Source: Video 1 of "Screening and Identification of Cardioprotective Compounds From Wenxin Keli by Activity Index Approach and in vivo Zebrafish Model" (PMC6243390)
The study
The authors test fractions and compounds of Wenxin Keli, a Chinese botanical medicine used for arrhythmia, on living zebrafish larvae whose heartbeat is disturbed with the drug terfenadine (a hERG channel blocker). Heart rate and rhythm are read from fluorescence recordings, in which the area of the heart is measured in each image.

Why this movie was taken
It is the side view of the heart of a larva in the normal group, which we take to be the control group without terfenadine or Wenxin Keli; companion movies show a vertical view and the other groups. The fish is transgenic Cmlc2-GFP, with GFP (green) only in the myocardium, so the green structure is the heart. Single panel, widefield fluorescence microscope with sCMOS camera. Larvae were recorded at 72 hours post-fertilization, kept in fish water with PTU. The methods state 100 images per recording at 10 or 20 frames per second; which rate applies here, and whether playback is real time, is not stated. No clock or scale bar.

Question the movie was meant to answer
How does the heart of a larva in the normal group move over time, and with what rate and rhythm?

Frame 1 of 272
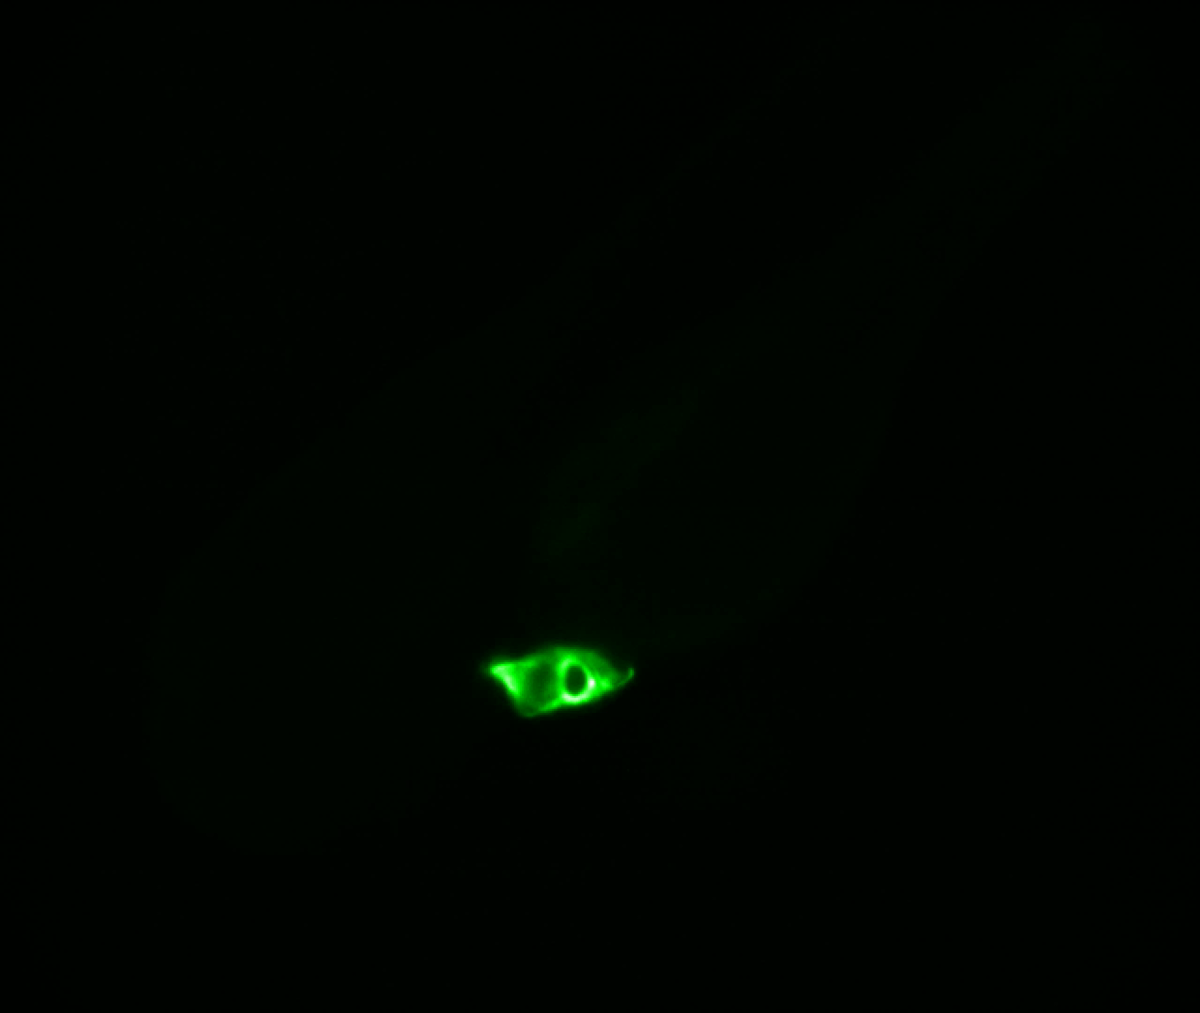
The heart of a three-day zebrafish larva is a two-chambered pump: blood enters the atrium from the sinus venosus, crosses the atrioventricular canal into the ventricle, and leaves through the outflow tract. Pacemaker cells at the venous pole normally start each beat. Excitation crosses the atrium, is delayed at the canal, then sweeps the ventricle, where calcium entry drives contraction and hERG-type potassium current helps repolarise the cells for the next beat. Terfenadine blocks that current, so this presumably untreated larva supplies the reference rate and rhythm.

Cmlc2-GFP marks only the myocardium, so blood and the rest of the fish stay dark. The muscle encloses two dark spaces, one broad and hazy and one sharply ringed, so neither lumen looks fully emptied. The ring is probably muscle seen end-on, either a chamber wall or the constricted canal; its brightness may reflect thick or overlapping wall, since widefield light sums through depth. The dimmer sheet beside it, ending in a thin curved strand, could be thin atrial wall reaching the venous pole, which would make the bright, tapered opposite end ventricle or outflow. The beat will test that assignment, because one still cannot reveal whether either chamber is filling or contracting.

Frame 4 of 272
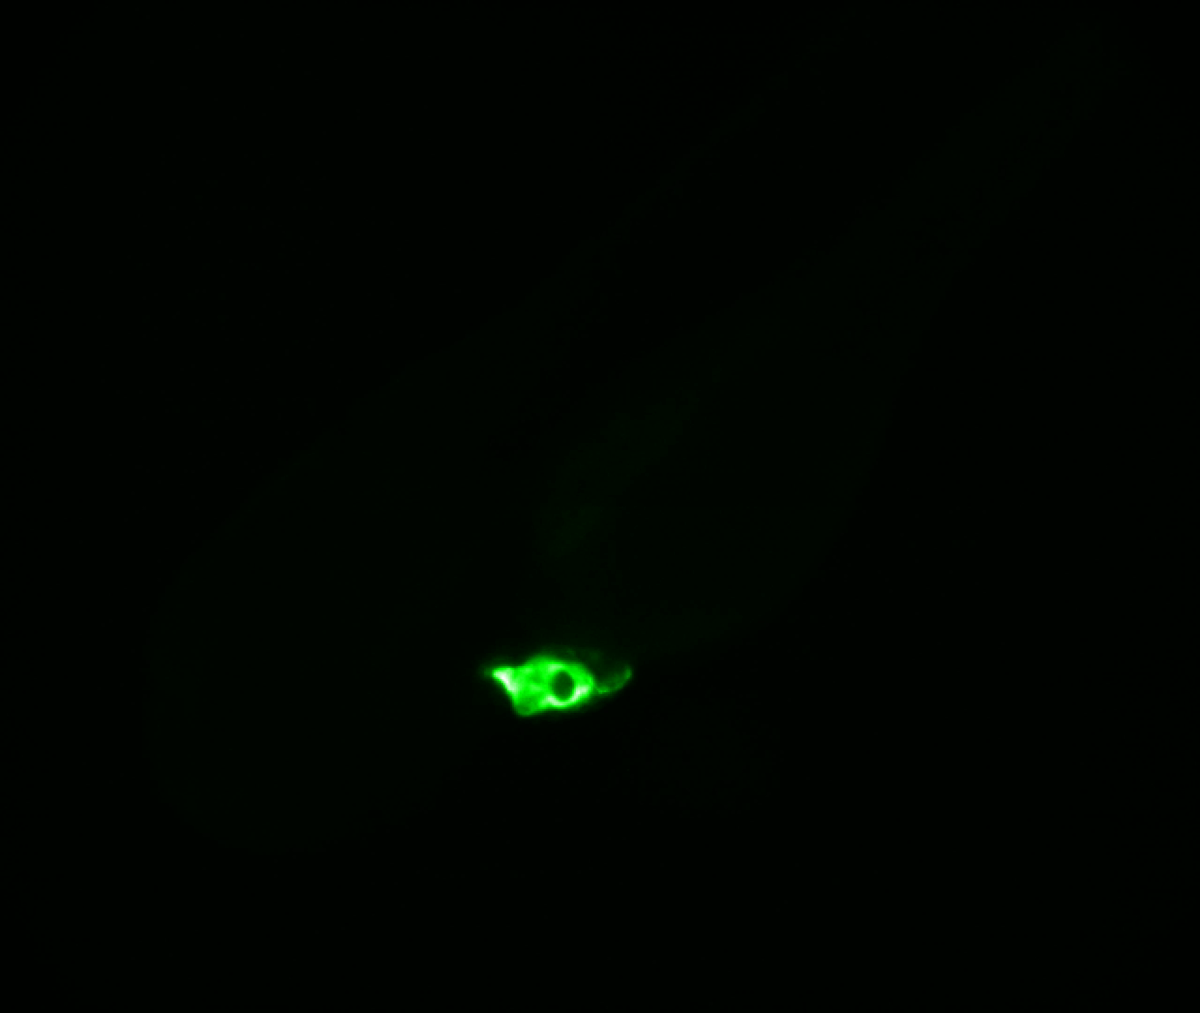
The ventricle is contracting, and the atrium is probably relaxing and refilling. Its broad lumen, dark in frame 1, is already narrowing in frame 2 and by frame 4 is largely replaced by bright, folded-looking myocardium. Calcium-driven shortening would thicken the walls and bring them together, putting more Cmlc2-GFP along each line of sight.

The ring is drawn toward the tapered end, which barely moves, as expected of a tethered arterial pole. On the other side, the thin sheet dims but still shows a faint outline and its anchored strand. That fits atrial muscle being stretched as the canal is pulled away, though the sheet leaving focus could also dim it. Reciprocal changes like these support the provisional chamber assignment.

The ring loses more than a third of its opening by frame 2, then reopens while the ventricle tightens, so it is probably not ventricular wall. If it is the canal, unlabelled cushions could fill its dark centre, so valve closure cannot be read. One contraction gives no rate or rhythm yet.

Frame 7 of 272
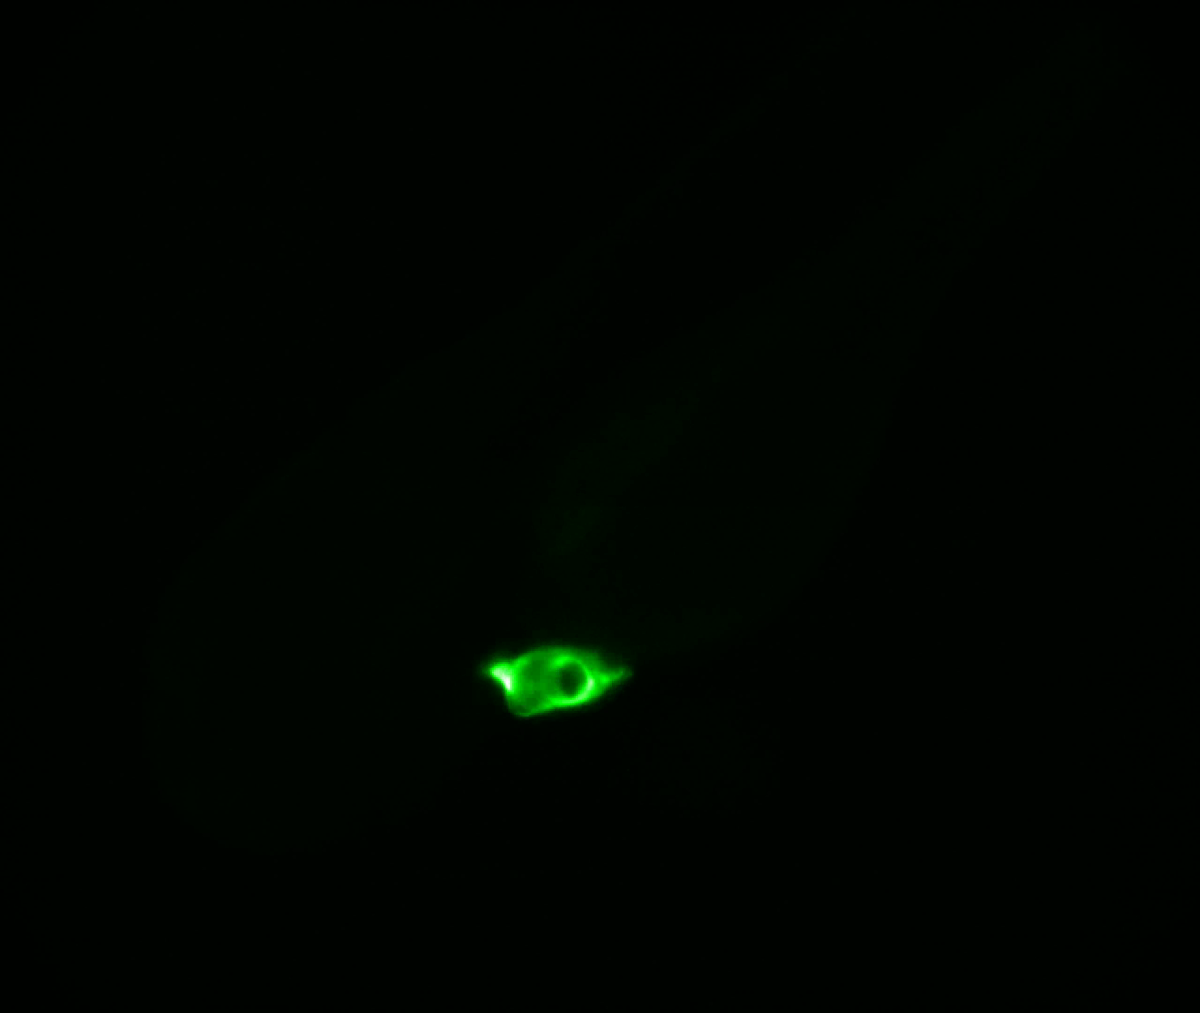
The ventricle has relaxed and is refilling, while the atrium is probably contracting to push blood into it. The folded ventricular myocardium has spread and dimmed around a broad, hazy lumen, as expected when calcium is cleared, the muscle lengthens and the wall thins. Repolarisation, partly through hERG-type current, normally permits this.

At the venous end, the faint atrial sheet has become a compact, brighter wedge tapering to its anchored strand. That reversal supports the chamber assignment, although the expanding ventricle could also push the atrium together passively, and tissue returning to focus could brighten it.

The ring has moved back toward the venous pole and widened. Its ventricular side is now much dimmer, while its venous side stays a bright arc. If it is the canal, this could mean it is opening into the ventricle, but the dark blood and unlabelled cushions hide any flow. The heart has gone from contraction to refilling, but the beat interval requires the next contraction.

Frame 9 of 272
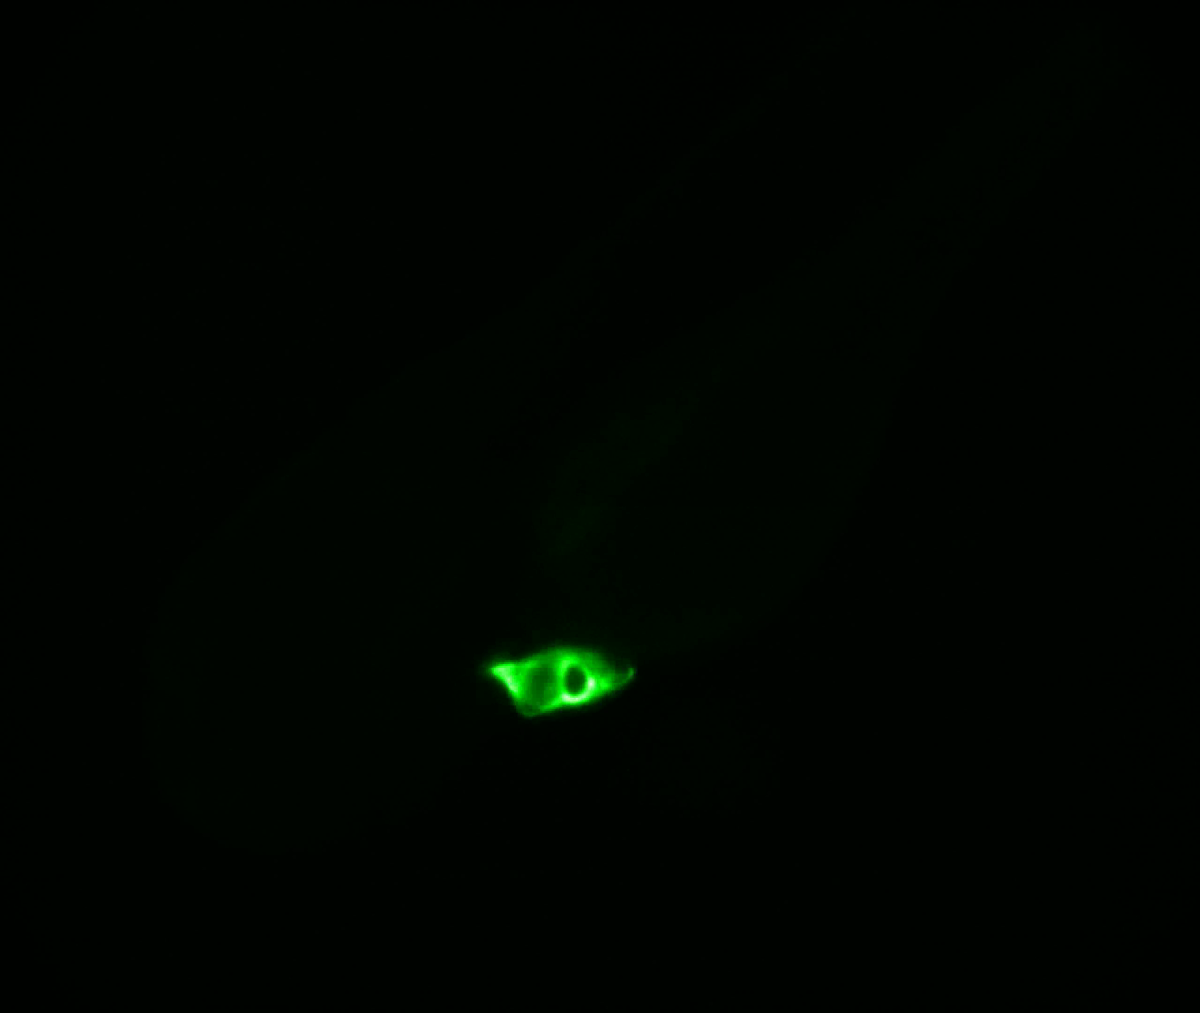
The heart is probably passing from atrial emptying toward the next ventricular contraction. The ring, open and dim on its ventricular side in frames 7 and 8, has by frame 9 become a smaller, complete band of bright myocardium. If it is the atrioventricular canal, its muscle may be constricting after the atrial wave and before the ventricle's, an order known from other zebrafish work. The ring tilting or coming into focus could look the same.

The ventricle has not emptied: its lumen remains broad and is darker, though its free lower wall has drawn slightly inward, perhaps as contraction begins. At the venous end, the wedge has thinned and its strand is again long and curved, consistent with the atrium starting to relax.

This configuration resembles that described in frame 1, suggesting a cycle of about eight frames. That is provisional until the ventricle contracts again, and frames 7 and 8 are nearly identical, so a duplicated frame could distort the count.

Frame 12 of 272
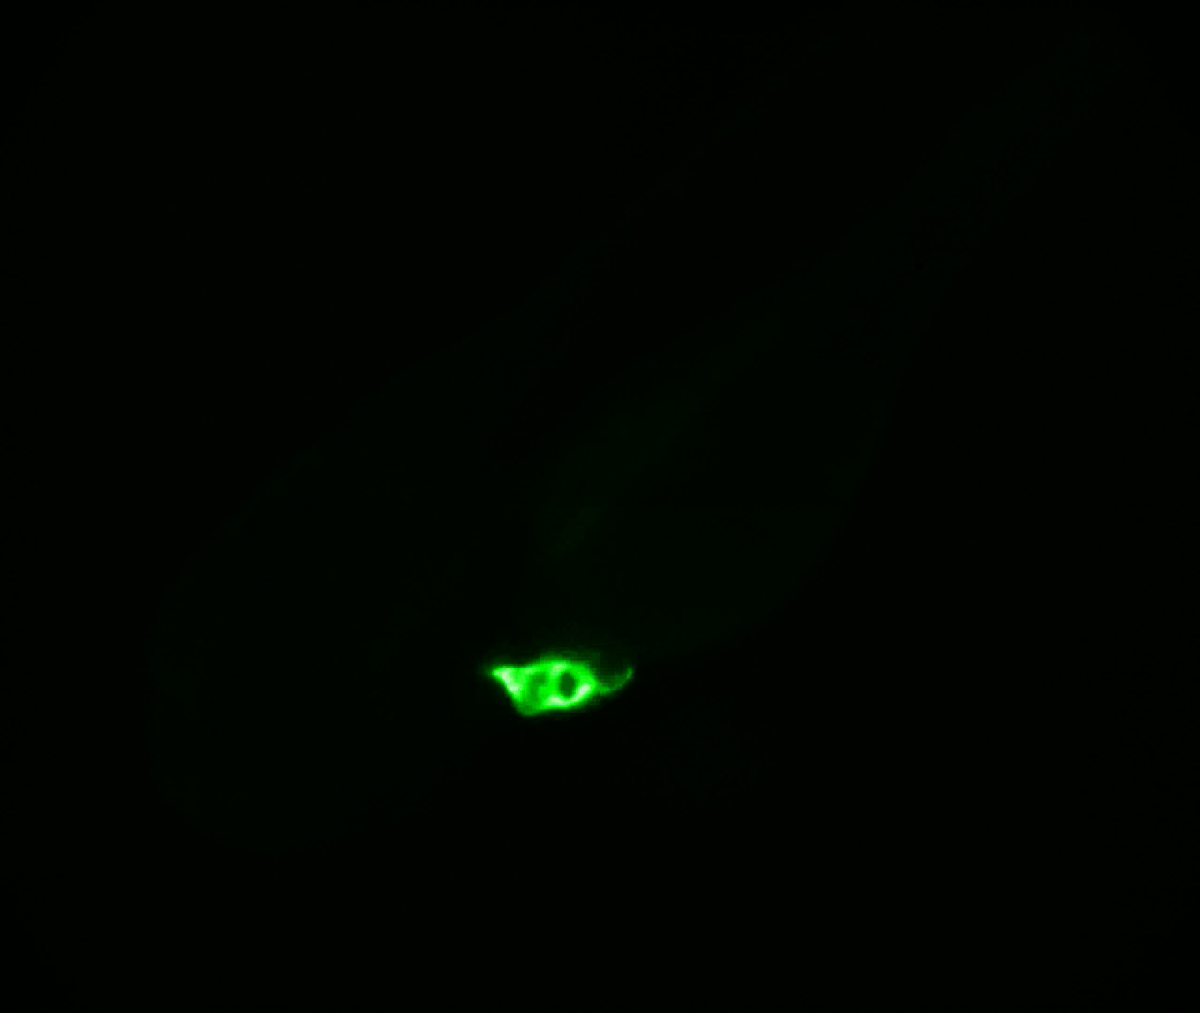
The ventricle has begun its second visible contraction. Its broad lumen, unchanged between frames 9 and 10, is by frame 12 reduced to a narrow, irregular cleft between bright walls, as expected when myocardium shortens and thickens. Emptying looks incomplete.

The ring shifts toward the arterial pole and its dark centre shrinks, while its lower wall and venous side stay bright. If it is the canal, ventricular shortening is probably pulling on it and perhaps squeezing it. Beyond it, the atrial wedge gives way to a faint sheet with a long strand still anchored at the venous pole. This repeat of the first beat's reciprocal pattern strengthens the chamber assignment, though sheet dimming could still include loss of focus.

Contraction-to-contraction spacing is about nine or ten frames, so the earlier eight-frame estimate was probably slightly short. Frames 9 and 10 are another near-identical pair, so images may be repeated in playback, limiting timing precision. One interval cannot establish regularity, nor a true rate without the frame timing.

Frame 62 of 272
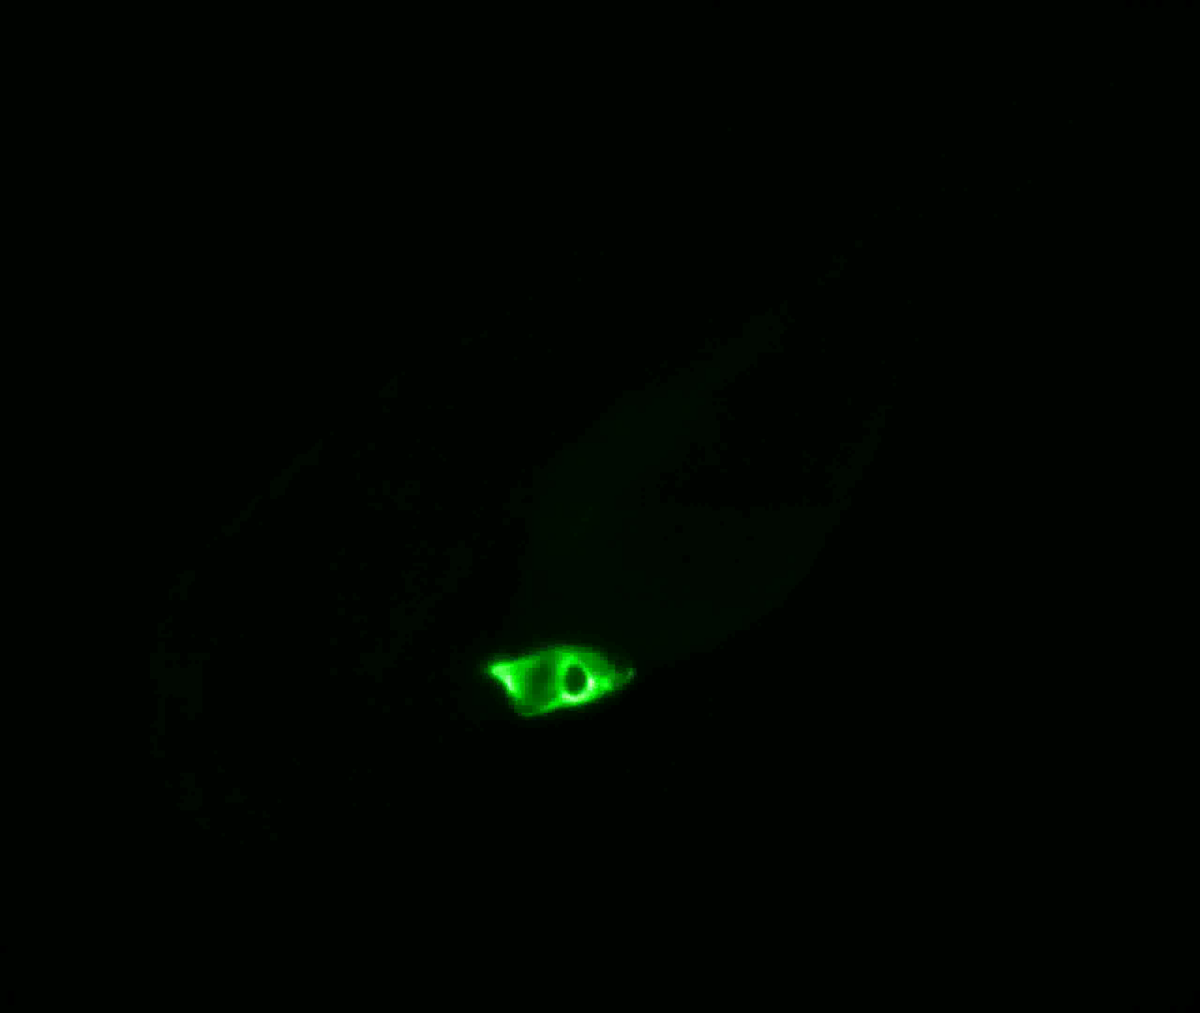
The ventricle is refilled and near the start of its next contraction, and the heart is pumping much as it did at the outset. Its filled states at frames 51–52 and 62 look alike, giving a cycle of about 10–11 frames, close to the first interval. In the contracted phase, at frame 57, its walls leave only a small cleft, much like frame 12, so contraction shows no obvious weakening and the chamber no lasting dilation.

The ring's timing suits an atrioventricular canal. It is wide at 59–61 as the ventricle relaxes, and by 62, with the ventricle full, has lost about a quarter of its opening. An emptying atrial lumen could look similar, but the dim, thin-walled muscle on the venous side behaves as a chamber of its own: spread and faint at 56–58, drawn into a compact wedge at 59–61. Companion side views also show a bright ring beside a separate dim chamber toward the yolk, and cmlc2 is known to be expressed strongly in the ventricle and weakly in the atrium (PMC2773122). That dim chamber is most likely the atrium.

The beats between frames 12 and 62 are evenly spaced. Each image is held for two or three frames, so playback shows rhythm, but rate needs the true frame timing.

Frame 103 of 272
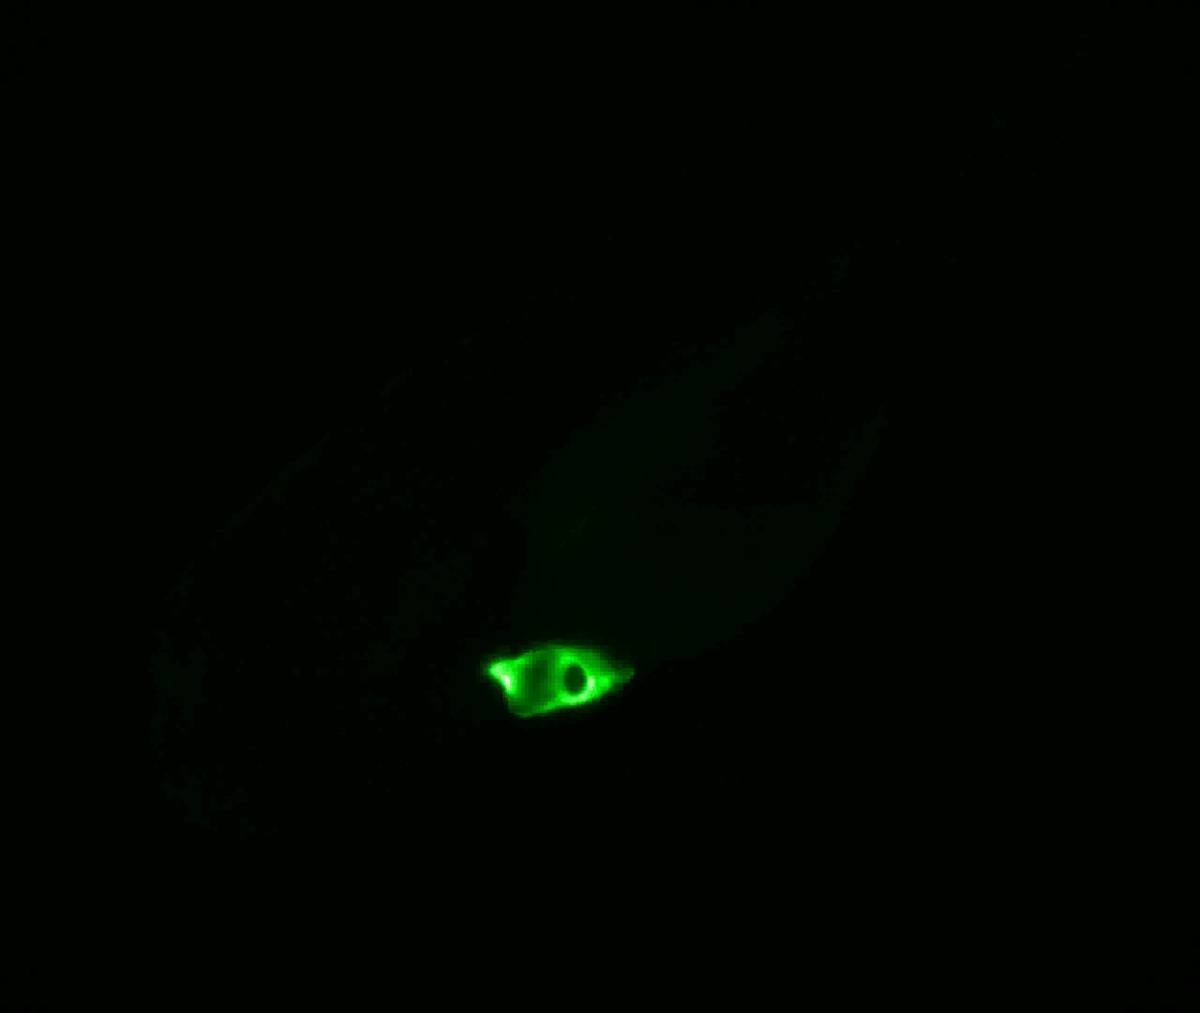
The ventricle has refilled with blood and the heart is still cycling as before, with no visible weakening or dilation. Its filled state at frame 92 returns at 103, giving about 11 frames per beat, and the state at 62 recurs between 92 and 95, as three such beats would predict. The beats so far are evenly spaced.

Within this beat the ventricle empties in steps until bright myocardium hides its lumen at 100–102, then is broad again one image later, so relaxation and filling look quick. The ring narrows to about half its opening at 97–99, while the ventricle is contracting, reopens while it is still tight, and remains open at 103. If it is the canal, its muscle has let go by the time blood enters, though the unlabelled valve tissue cannot be followed. The venous sheet is faint and spread at 97–99 but compact and bright at 103, as expected of an atrium that fills during ventricular contraction and then squeezes its blood onward.

The 272 frames hold exactly 100 distinct images, and a beat spans just under four. At 10 images per second that is about 155 beats per minute, plausible beside the 171 ± 6 reported at 72 hours (PMC13262856); 20 would imply over 300.

